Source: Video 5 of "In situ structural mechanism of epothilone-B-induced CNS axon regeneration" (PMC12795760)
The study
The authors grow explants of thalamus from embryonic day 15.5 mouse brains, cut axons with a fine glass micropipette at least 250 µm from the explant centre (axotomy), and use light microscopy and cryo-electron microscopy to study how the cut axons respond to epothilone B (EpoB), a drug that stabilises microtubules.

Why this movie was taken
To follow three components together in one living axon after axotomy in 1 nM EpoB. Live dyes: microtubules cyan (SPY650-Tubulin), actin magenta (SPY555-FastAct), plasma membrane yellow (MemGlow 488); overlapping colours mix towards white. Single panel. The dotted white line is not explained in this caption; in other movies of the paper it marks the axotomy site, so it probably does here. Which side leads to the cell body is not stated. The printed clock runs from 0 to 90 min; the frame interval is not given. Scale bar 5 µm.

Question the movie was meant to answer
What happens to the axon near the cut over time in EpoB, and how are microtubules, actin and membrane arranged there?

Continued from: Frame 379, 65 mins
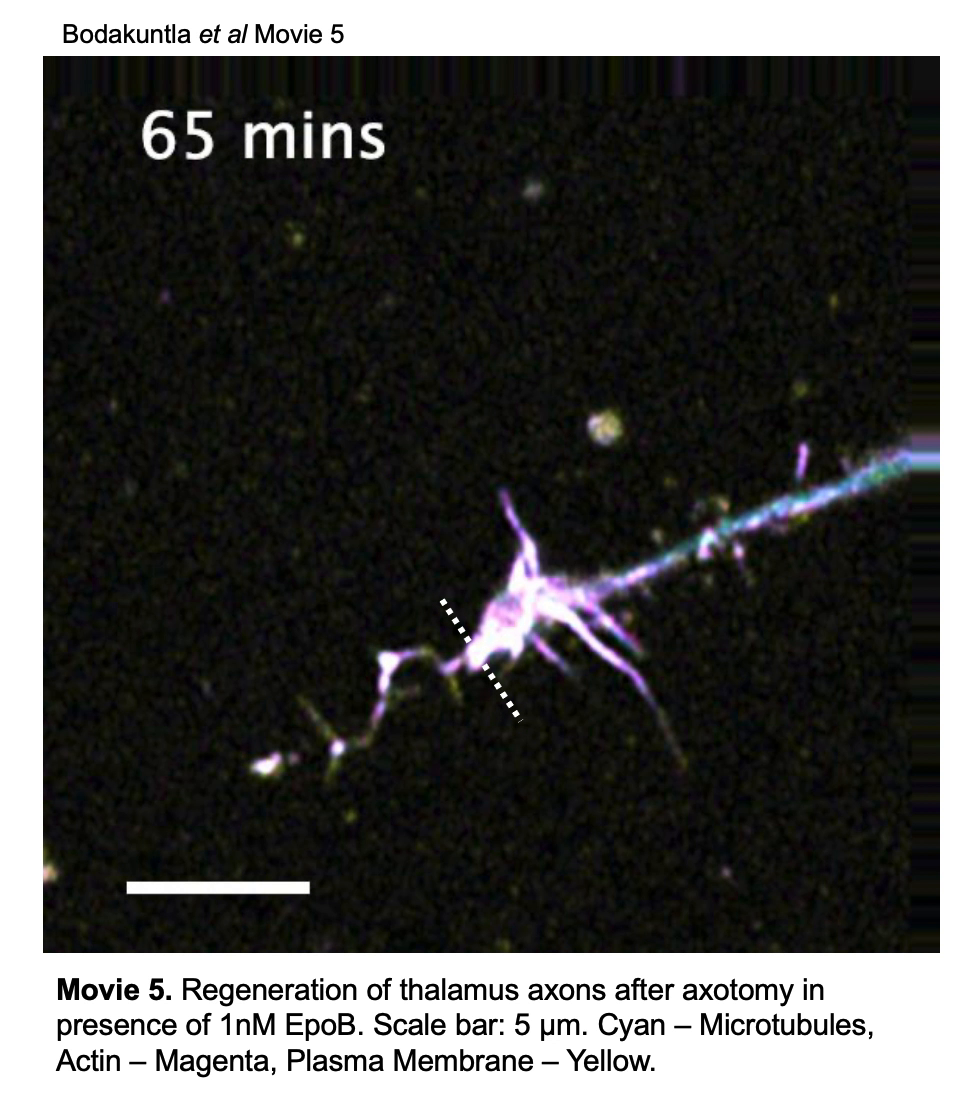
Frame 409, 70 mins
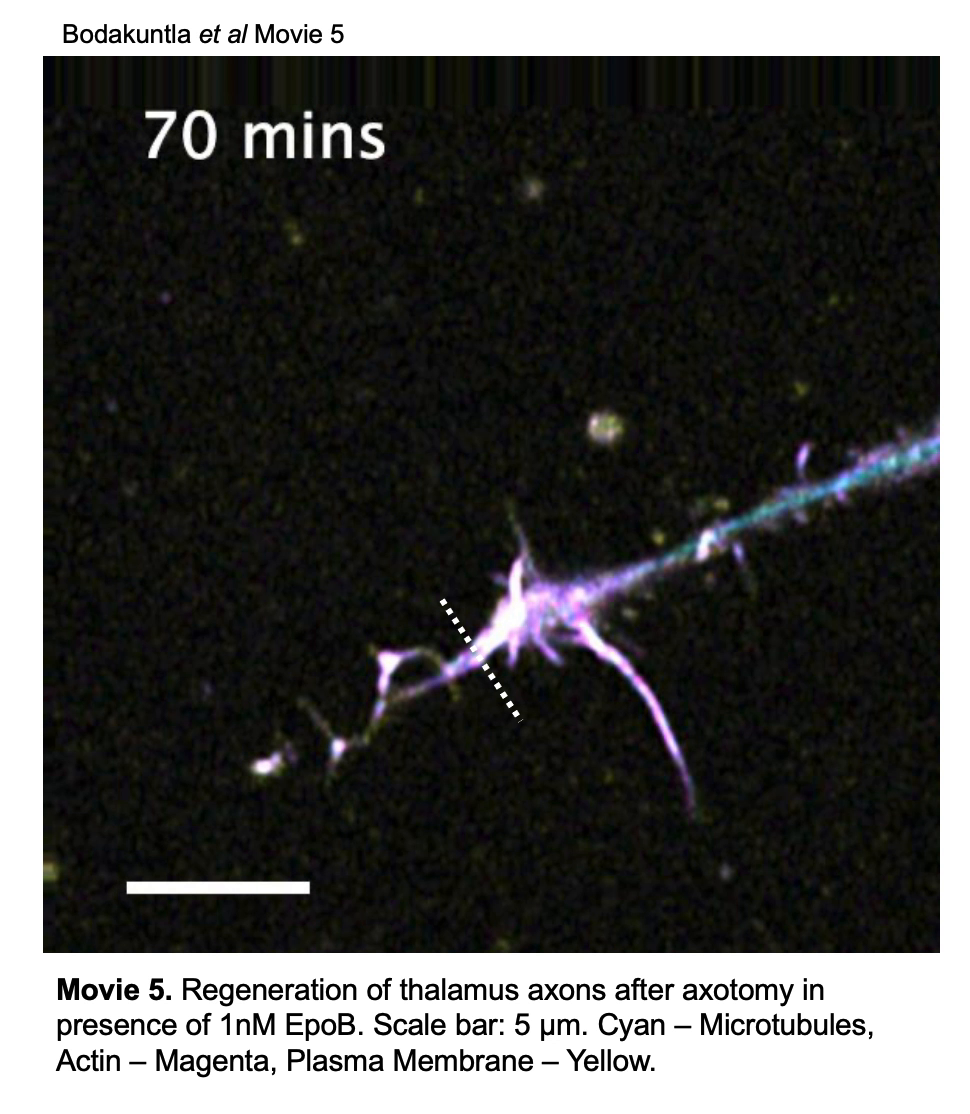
The stump is redirecting its outgrowth forward. Its dense end narrows into a wedge at the probable cut line and sends out a straight process about 2.5-3 µm long, which cuts across the looped strand and reaches it farther on. Debris and the loop hold still, so this is new outgrowth, probably a filopodium using the old strand as a foothold. Actin and weaker tubulin signal run along its length. Near its far end it meets a membrane-labelled side twig of the old strand, present since the start and pointing back toward the stump, so membrane signal there need not be new. Microtubules may be entering but are not resolved.

The rear process extends by over 1 µm more, and actin, tubulin and membrane signals all now fill the length that was faint before. That supports thin protrusions thickening around an actin bundle as they persist. The front process shrinks to a short actin-rich stalk with a faint tip, so support for the protrusions is selective.

Behind them, the saturated body thins and the neck broadens, with tubulin signal fanning into the body beside actin. Microtubules may be splaying forward as contraction eases, as in other growth cones, though net advance remains unproven.

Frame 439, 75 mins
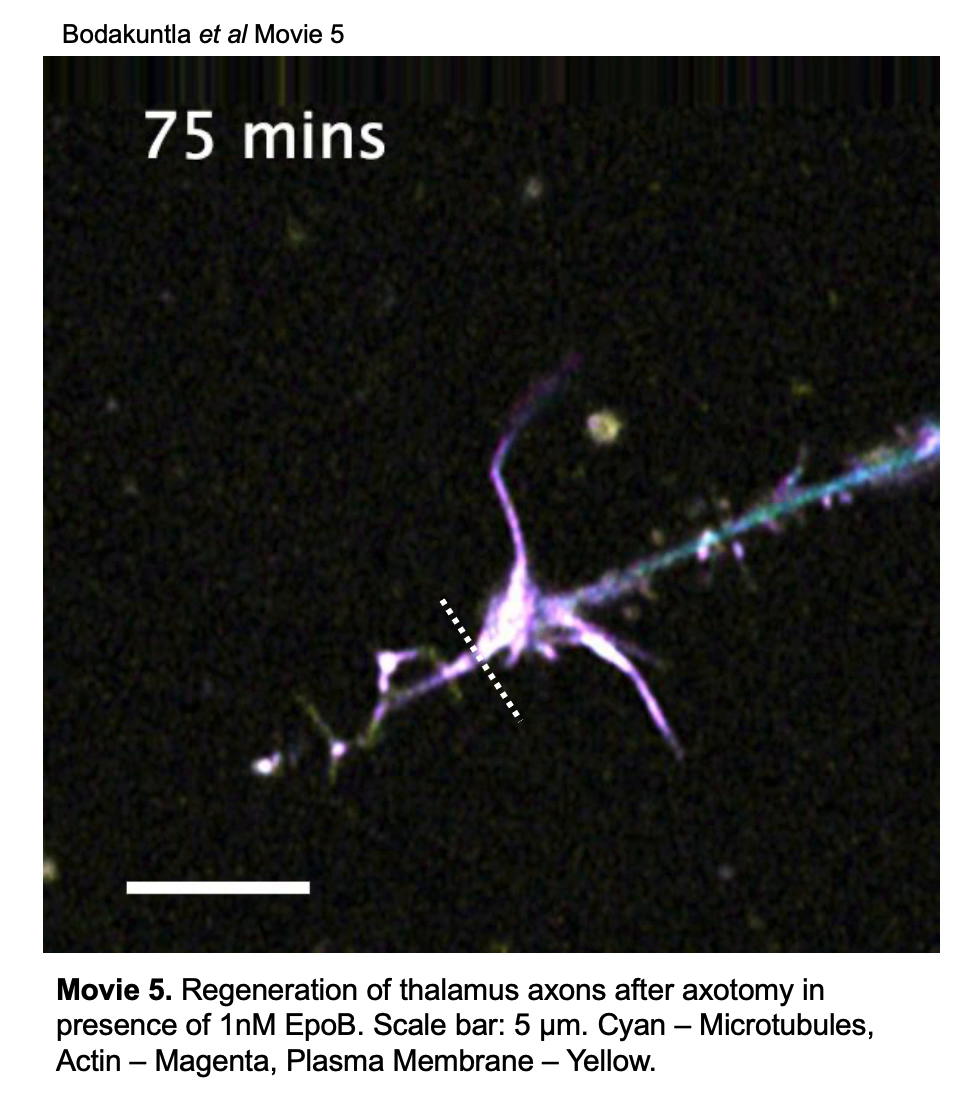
The stump shifts its main outgrowth to the front side, where the process that had shrunk to a stalk is now about 6-7 µm long. That is roughly 4-5 µm gained in 5 min, about 1 µm/min, a plausible rate for actin polymerisation in a filopodium. Actin loss there at 70 min therefore did not mark a protrusion being abandoned, as I had suggested. The process bends sharply and its outer part is blurred, with actin and some tubulin signal but little membrane signal. The tip is probably swinging free, so movement between exposures could explain the mismatch.

Meanwhile the rear process shortens by about 1.5 µm and straightens, and dense material gathers in a triangular base under the front one, suggesting that protrusions compete for cytoplasm and actin. The forward process persists on the old strand without visible lengthening.

The neck narrows and the tubulin fan behind the body largely closes, so any microtubule splaying was brief. The shaft's tubulin core stays continuous, and the body has not advanced.

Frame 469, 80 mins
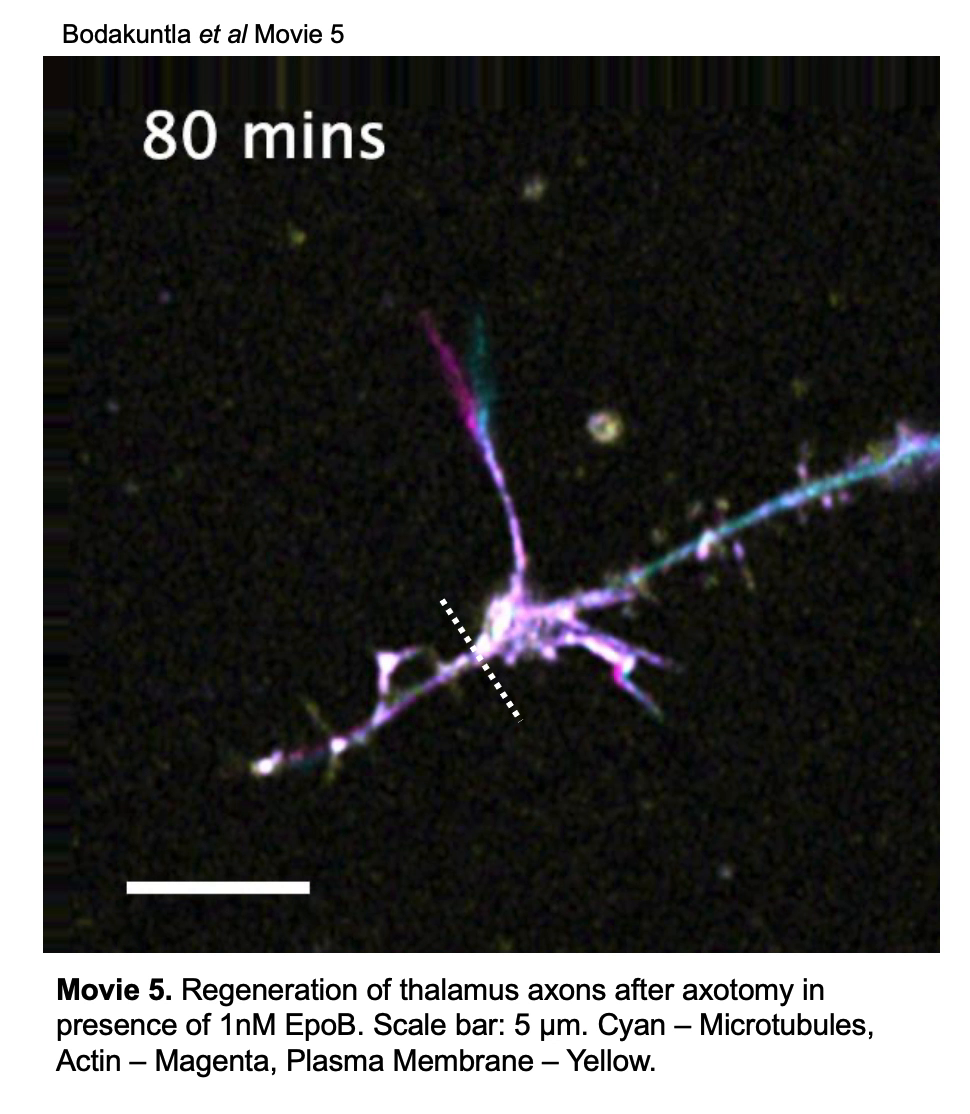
The stump now puts its clearest growth into the forward direction. The process running along the old strand reaches the next bead, and fainter signal continues to the last one, about 6.5 µm beyond the probable cut line. This gain of up to 3.5 µm supports the strand acting as a foothold, although actin could instead be refilling the strand itself. The dense body has not followed.

The front process straightens and reaches about 8 µm, while its triangular base empties. Its outer actin and tubulin signals split into two similar lengths pointing different ways. Movement between exposures explains this better than real branching and supports a free, swinging tip. Tubulin signal then probably runs far along the process, perhaps as an entering microtubule, though dye crosstalk could mimic it.

The rear process shortens by over 1 µm and kinks, as if losing tension. The saturated body opens into an actin-rich meshwork extending into the neck, while the shaft's tubulin core stays continuous.

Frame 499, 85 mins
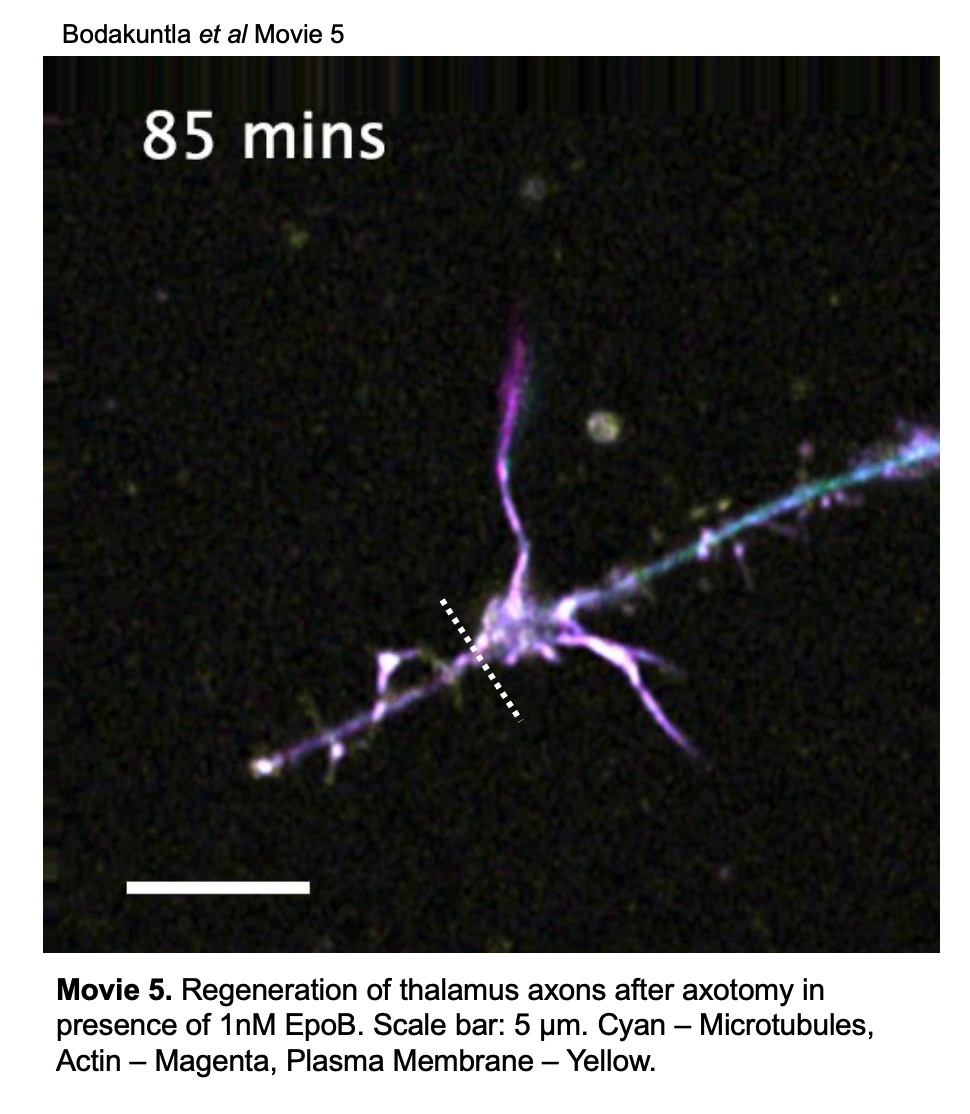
The stump again spreads its resources among several explorers, and the rear process now regains what it had lost. Its tip extends by about 1.5-2 µm, the kink disappears, and actin with some tubulin signal fills a thick, straight stalk. Renewed actin polymerisation against a firm adhesion would do this, so the earlier slackening was temporary.

The forward process now runs straight to the last bead, leaving the previous bead about 0.3-0.5 µm to the side on a short spur. It has probably pulled taut from its far attachment, which favours a process using the old strand as a foothold over simple refilling of that strand.

The front process stays near 8 µm but bends and swings; its outer part is mainly actin-labelled with only faint tubulin signal, weakening the case for a microtubule stably held there.

The body loses its saturated core and the neck its actin meshwork. Material may be spreading or moving into processes, but nearby debris is also fading in all three dyes, so part of the loss is probably dye bleaching. The shaft's tubulin core continues behind them, still without clear body advance.

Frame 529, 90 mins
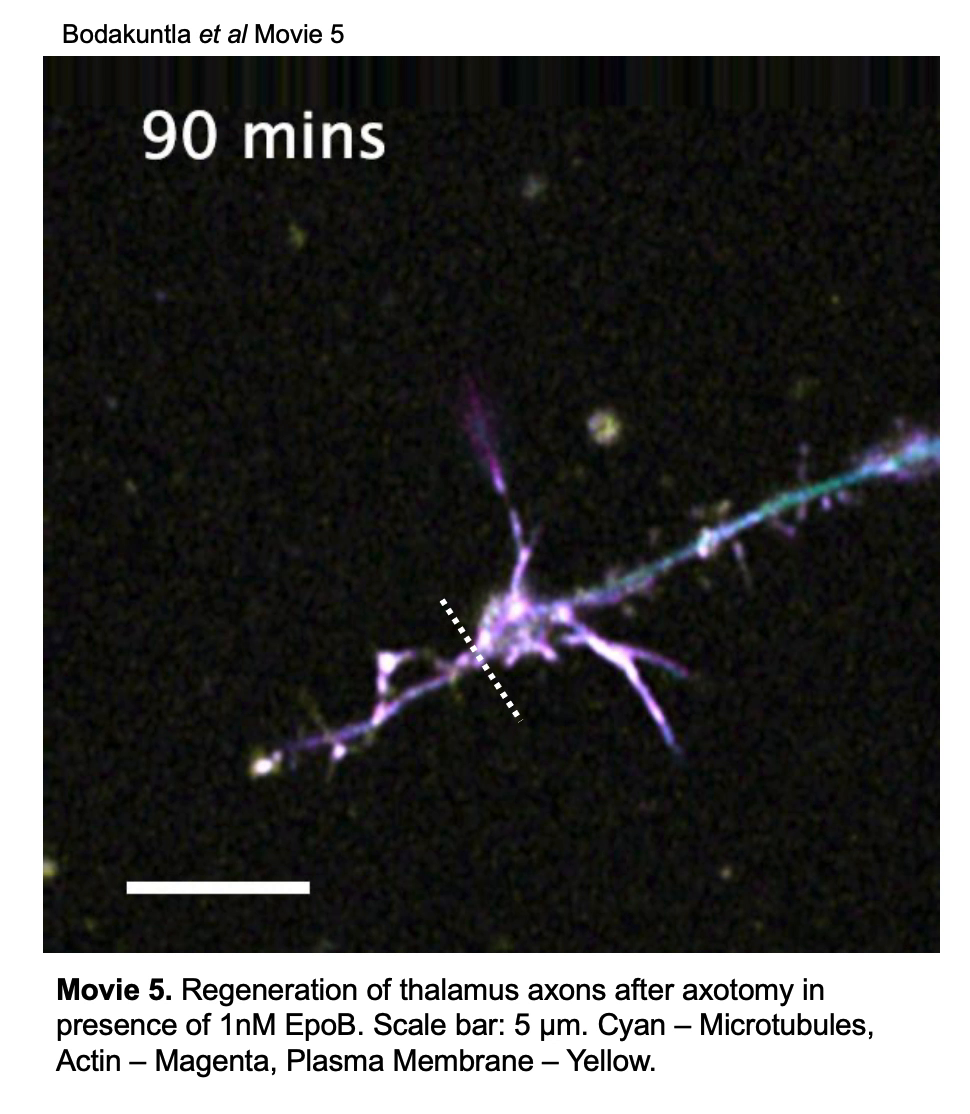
The stump ends the movie still exploring rather than advancing, with its side processes partly shrinking again. The front process shortens by about 1.5-2 µm and swings toward the cut; its blurred, mainly actin-labelled end still appears free, though tilting out of focus could exaggerate the loss. A short spur remains at its old bend, perhaps a new branch.

The rear process swings its tip about 0.7 µm toward the cut, while its side branch becomes longer and richer in actin. The main tip gains some tubulin signal, possibly an entering microtubule. The forward process bows and dims toward the last bead, so its tension was not sustained.

The neck narrows, and tubulin signal runs more directly into the body. Over 90 min, the shaft kept a continuous tubulin core while its end changed from a dense swelling into a growth-cone-like array of actin-rich processes. This suggests early regrowth without net body advance; EpoB's contribution cannot be judged without an untreated axon.

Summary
A cut axon must keep its microtubule core, reseal its membrane and build an actin-driven tip before it can regrow. This stump, already swollen and apparently resealed at 0 min, kept continuous tubulin signal in its shaft throughout. From 0 to 60 min its end alternately contracted and spread without net advance, probably through actomyosin tension and cytoplasm flow between attached protrusions. A membrane-rich patch lay past the probable cut line from 25 to 50 min and had nearly gone by 55 min. Dense cytoplasm crossed the line at 50 min but withdrew. The shaft's tubulin core narrowed mainly between 25 and 45 min, and the shaft briefly thickened at 60 min.

From 65 min the end became growth-cone-like. Actin-rich processes lengthened, one forward along the old strand (70–85 min) and one sideways to about 8 µm (75–80 min). The saturated body opened out, although dye fading exaggerates this. By 90 min some processes had partly shrunk. Cytoplasm and actin may have been shared among competing processes, since some shortened as others grew.

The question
The movie answers this partly. The dense swelling (0, 45 min) became an array of thin exploratory processes (65–90 min), including a forward one reaching about 6.5 µm beyond the probable cut line (80–90 min). This is early regrowth of protrusions, but the body did not advance.

Tubulin signal dominates the shaft core, actin dominates the processes and their bases, and membrane outlines the end and sometimes extends beyond most of the cytoskeletal signal (25, 50 min). Weaker tubulin signal follows actin along several processes (65–90 min), but saturation, possible dye crosstalk and movement between exposures hide individual microtubules. One axon without an untreated control cannot show what EpoB contributed. In the study's companion movies, untreated cut axons are labelled stalled or retracting, and another axon in 1 nM EpoB repeatedly extends and withdraws thin processes, reaching about 10 µm past its cut at 40 min. That fits a growth-promoting effect, but from few axons.

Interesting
1. The forward process follows the old strand to its last bead (70–85 min), first meeting a side twig of that strand that had pointed back toward the stump since 0 min. The strand may be an adhesive foothold left by the severed part or by retraction. Moderately sure of the contact; refilling of the strand remains possible. Label the distal part separately before cutting, or remove the strand with a laser.

2. The membrane-rich patch keeps an area of about 2 µm² from 25 to 50 min, mostly with little actin or tubulin signal. It fills the space between the old strand and a thin process present both before and after it, so it may be a web held between them, or repeated blebs, perhaps storing membrane for growth. A rod of actin and tubulin appears in it at 45 min, just before dense cytoplasm enters (50 min). Low certainty. Image every few seconds with a more sensitive actin label, and inhibit myosin II or Arp2/3.

3. The shaft's tubulin core narrows from about 0.8 to 0.4 µm between 25 and 45 min, some 20 min before the processes lengthen, while its peak signal does not fall. The microtubules may be bundling more tightly as the shaft empties into the tip or is stretched. Fairly sure of the narrowing and its timing, unsure of the cause; membrane thinning is exaggerated by dye fading, since debris fades too. Measure volume with a cytoplasmic fluorophore and count microtubules by electron microscopy, with uncut and untreated controls.

